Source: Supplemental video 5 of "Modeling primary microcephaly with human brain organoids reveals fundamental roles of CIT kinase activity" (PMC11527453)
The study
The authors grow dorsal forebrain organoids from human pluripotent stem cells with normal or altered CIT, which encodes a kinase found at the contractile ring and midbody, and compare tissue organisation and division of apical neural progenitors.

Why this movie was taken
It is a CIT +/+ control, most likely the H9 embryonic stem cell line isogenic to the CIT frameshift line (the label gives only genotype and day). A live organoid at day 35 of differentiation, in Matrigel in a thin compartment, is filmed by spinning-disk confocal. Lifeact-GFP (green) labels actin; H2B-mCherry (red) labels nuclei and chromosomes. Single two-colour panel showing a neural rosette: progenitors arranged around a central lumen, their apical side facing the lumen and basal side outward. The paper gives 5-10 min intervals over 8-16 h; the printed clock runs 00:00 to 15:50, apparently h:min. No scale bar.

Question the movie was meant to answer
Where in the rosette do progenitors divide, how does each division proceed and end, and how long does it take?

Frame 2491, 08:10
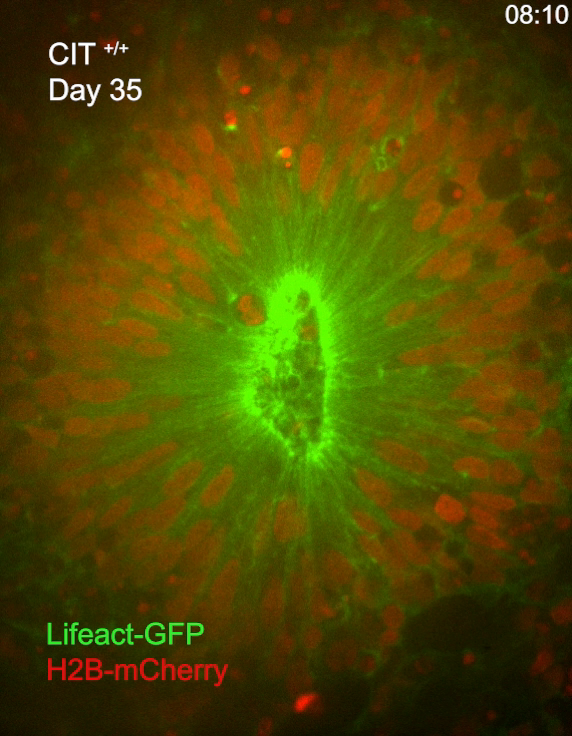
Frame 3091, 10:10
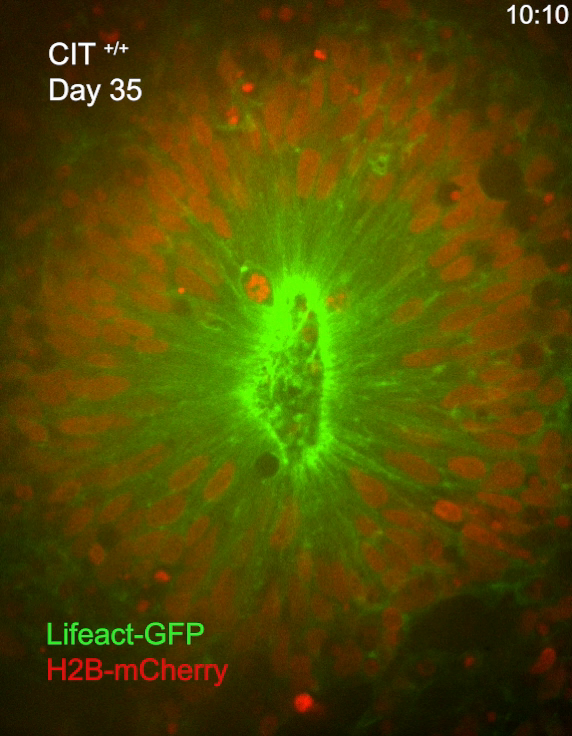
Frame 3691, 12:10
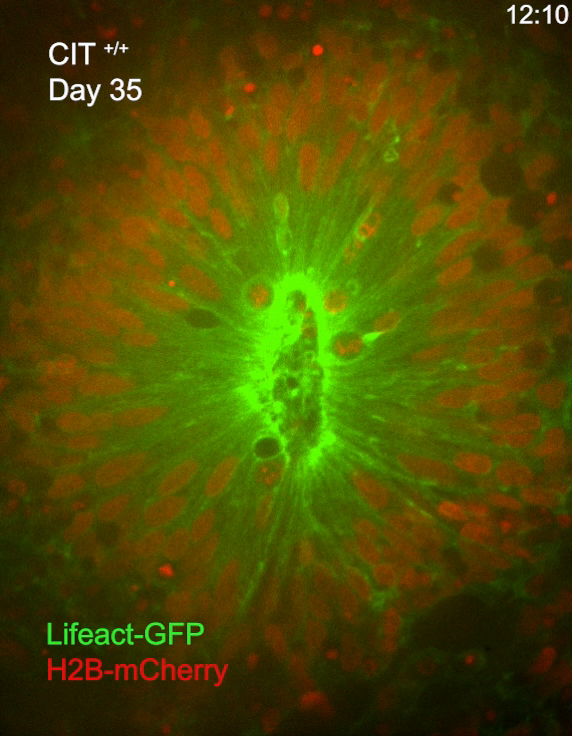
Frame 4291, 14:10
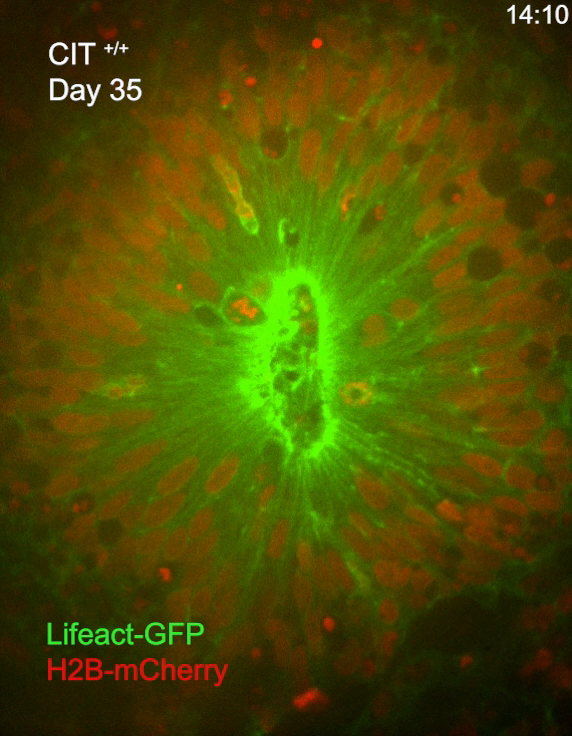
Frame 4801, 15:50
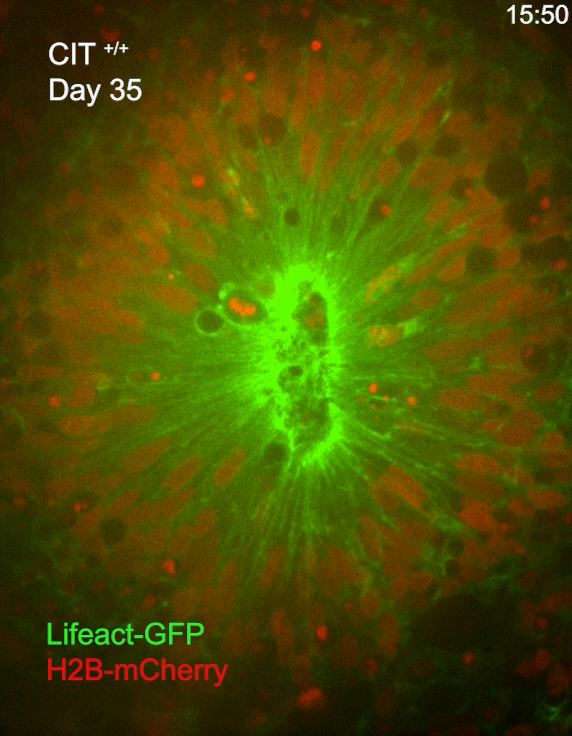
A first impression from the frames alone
A nucleus that seems to leave a long mitosis without visible segregation and then stays apical for about three hours. Seen: a progenitor holds bright, ring-like condensed H2B from about 09:50-10:10 to 11:40, then a smaller, dimmer mass. From 12:10-12:40 a single smooth, round, faint nucleus lies at nearly the same place against the apical belt, and one can be found there at 13:10, 13:40, 14:10, 14:30, 15:00 and faintly at 15:50. No plates, furrow or Lifeact boundary are seen for it. Other daughter nuclei here retreat by about a nuclear length within an hour. Inference: it may have slipped out of mitosis undivided, or it may be a daughter that cannot migrate because the next rounded mitotic cell blocks its basal path. The earlier notes explain exit with a sister out of plane, but do not explain why the nucleus stays apical. Identity through 11:40-12:20 is uncertain.

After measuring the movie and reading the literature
A stalled dividing cell slipping out of focus
In a normal human brain organoid, one dividing progenitor rounds up beside the central cavity, is never seen to separate its chromosomes, and stays there as a round body for almost six hours while fading from the single plane shown, which most likely is one of the stalled divisions the authors already counted and not a cell that left division and failed to migrate.

The test that would settle this, looking for a sister in neighbouring planes, cannot be run on the published single plane. What follows concerns one cell.

It condenses at 10:00 beside the upper lumen, rounds against the apical belt, and holds a clumpy chromosome ring until 11:40. The first reader's main doubt can be settled: a round body is present at every 10-min step to the end at nearly the same place, with negligible drift. The last half hour is very faint.

The late object is not a smooth nucleus. Its red mass is mottled and changes from lump to U to arc to bar, inside a wider round body. Measured the same way as 54-74 interphase nuclei, its peak falls from 139 to 37 by 12:40, then returns to 96 at 13:00, above all 64 nuclei, while its area is below all of them. Two true daughters were down to 36-52 within an hour of anaphase. Distant nuclei and the lumen stay equally sharp, so the stage did not refocus. An earlier cell at this spot also dimmed, but a nucleus reappeared, elongated and moved basally within an hour.

Some measurements go the other way. The signal drops by about 30% in a single frame, and the small areas after 11:50 resemble those of real daughters. Brightness is within the interphase range at 12:40 and at most points after 13:10, so condensation is not shown late. Texture is also high in faint noise.

A mitosis stalled and slipping out of the plane remains most likely (about 50%). A division along the optical axis with one daughter left in view is a real rival (about 28%); cell death is less likely (12%), slippage less again (6%). Blocking by the next mitotic cell is poorly timed, since that cell arrives only at 13:00.

Of seven mitoses followed here, three show two daughters, two probably divide, one is unfinished at the end, and this one shows no segregation. A similar fading round cell appears in one of three other movies. The cause is untested. Light is known to lengthen mitosis in cultured cells, but the few durations here give no clean trend.

The paper defines and counts such stalled cells, 23% of CIT +/+ progenitors, in Fig. 5I; Figs 4 and S6 do not show this case. What is left is a several-hour follow-up of one fading cell, too uncertain to count as a finding.

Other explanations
1. Division along z, one daughter staying in view and not retreating, about 28%. FOR: abrupt drop; areas like true daughters; body radius 14 to about 11 px, about half volume if spherical; the same-site cell also dimmed and then showed one nucleus. AGAINST: peak rises again to 96 at 13:00; no steady growth or elongation; still apical 4 h later, against about 36 min mean and none above about 60 min in Fig. 5J for CIT +/+.
2. Dying or shrinking mitotic cell, about 12%. FOR: shrinking body; another cell here fragments at 13:30-15:50. AGAINST: no fragments or bright ball.
3. Slippage into an undivided G1 nucleus, about 6%. FOR: no segregation seen; late brightness often within the interphase range. AGAINST: area at or below the 8th percentile of interphase to 15:10, when an undivided nucleus should be large; 13:00 recovery.
4. Daughter blocked by the next mitotic cell, about 2%. Needs rival 1 first, and the neighbour arrives only at 13:00. The needed test, many daughters with and without such a neighbour, was not run: one case only.
5. A different cell, about 2%: track unbroken at 10-min steps.

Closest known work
PMC11527453 (source; opened in passages): nearest. Same experiment and genotype; counts stalled mitoses, a class that would include this cell. Left as new: only the several-hour follow-up of one fading cell, with the stall inferred.
PMC10620154 (opened in part): light lengthens mitosis in cultured RPE1 cells and the effect accumulates over about 12 h; other cells, delays of minutes.
PMC5110243 (opened in part): human apical progenitors in D30 organoids stay about 5 min longer in prometaphase-metaphase than chimpanzee; normal divisions, no hours-long stall in the parts read.
PMC7538155 (opened in part): apical crowding and basal drift in zebrafish retina; population level, not one blocking neighbour.
PMC3814721 (search opening only): metaphase progression defects in zebrafish microcephaly models; mutants.

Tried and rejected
Cannot be run here: search for a sister above or below, and integrated H2B as ploidy (one plane only). First tracker jumped to the neighbour at 13:50; redone with limited steps and fixed late windows (whose 13:50 row still jumped). Target peaks after 13:00 in a check include the neighbour and are not used; the a check 'ref' column is contaminated after 12:50. The earlier comparison of target and interphase by unlike measures was replaced by one measure. Texture over brightness did not separate states in checks, and in a check it is also high in faint frames. The arrowed peak trace of a check mixed in interphase nuclei and was replaced. Stage drift and whole-field refocus were tested and rejected. 4801 frames are about 96 real time points, so one per 10 min was used. Entry to anaphase seemed to lengthen (about 80, 100, 130 and over 170 min), but that is four cells, two uncertain, and the order is not clean: the 130 min cell entered before the 100 min one, so no trend is claimed. Searches for slippage in neural progenitors gave no match.

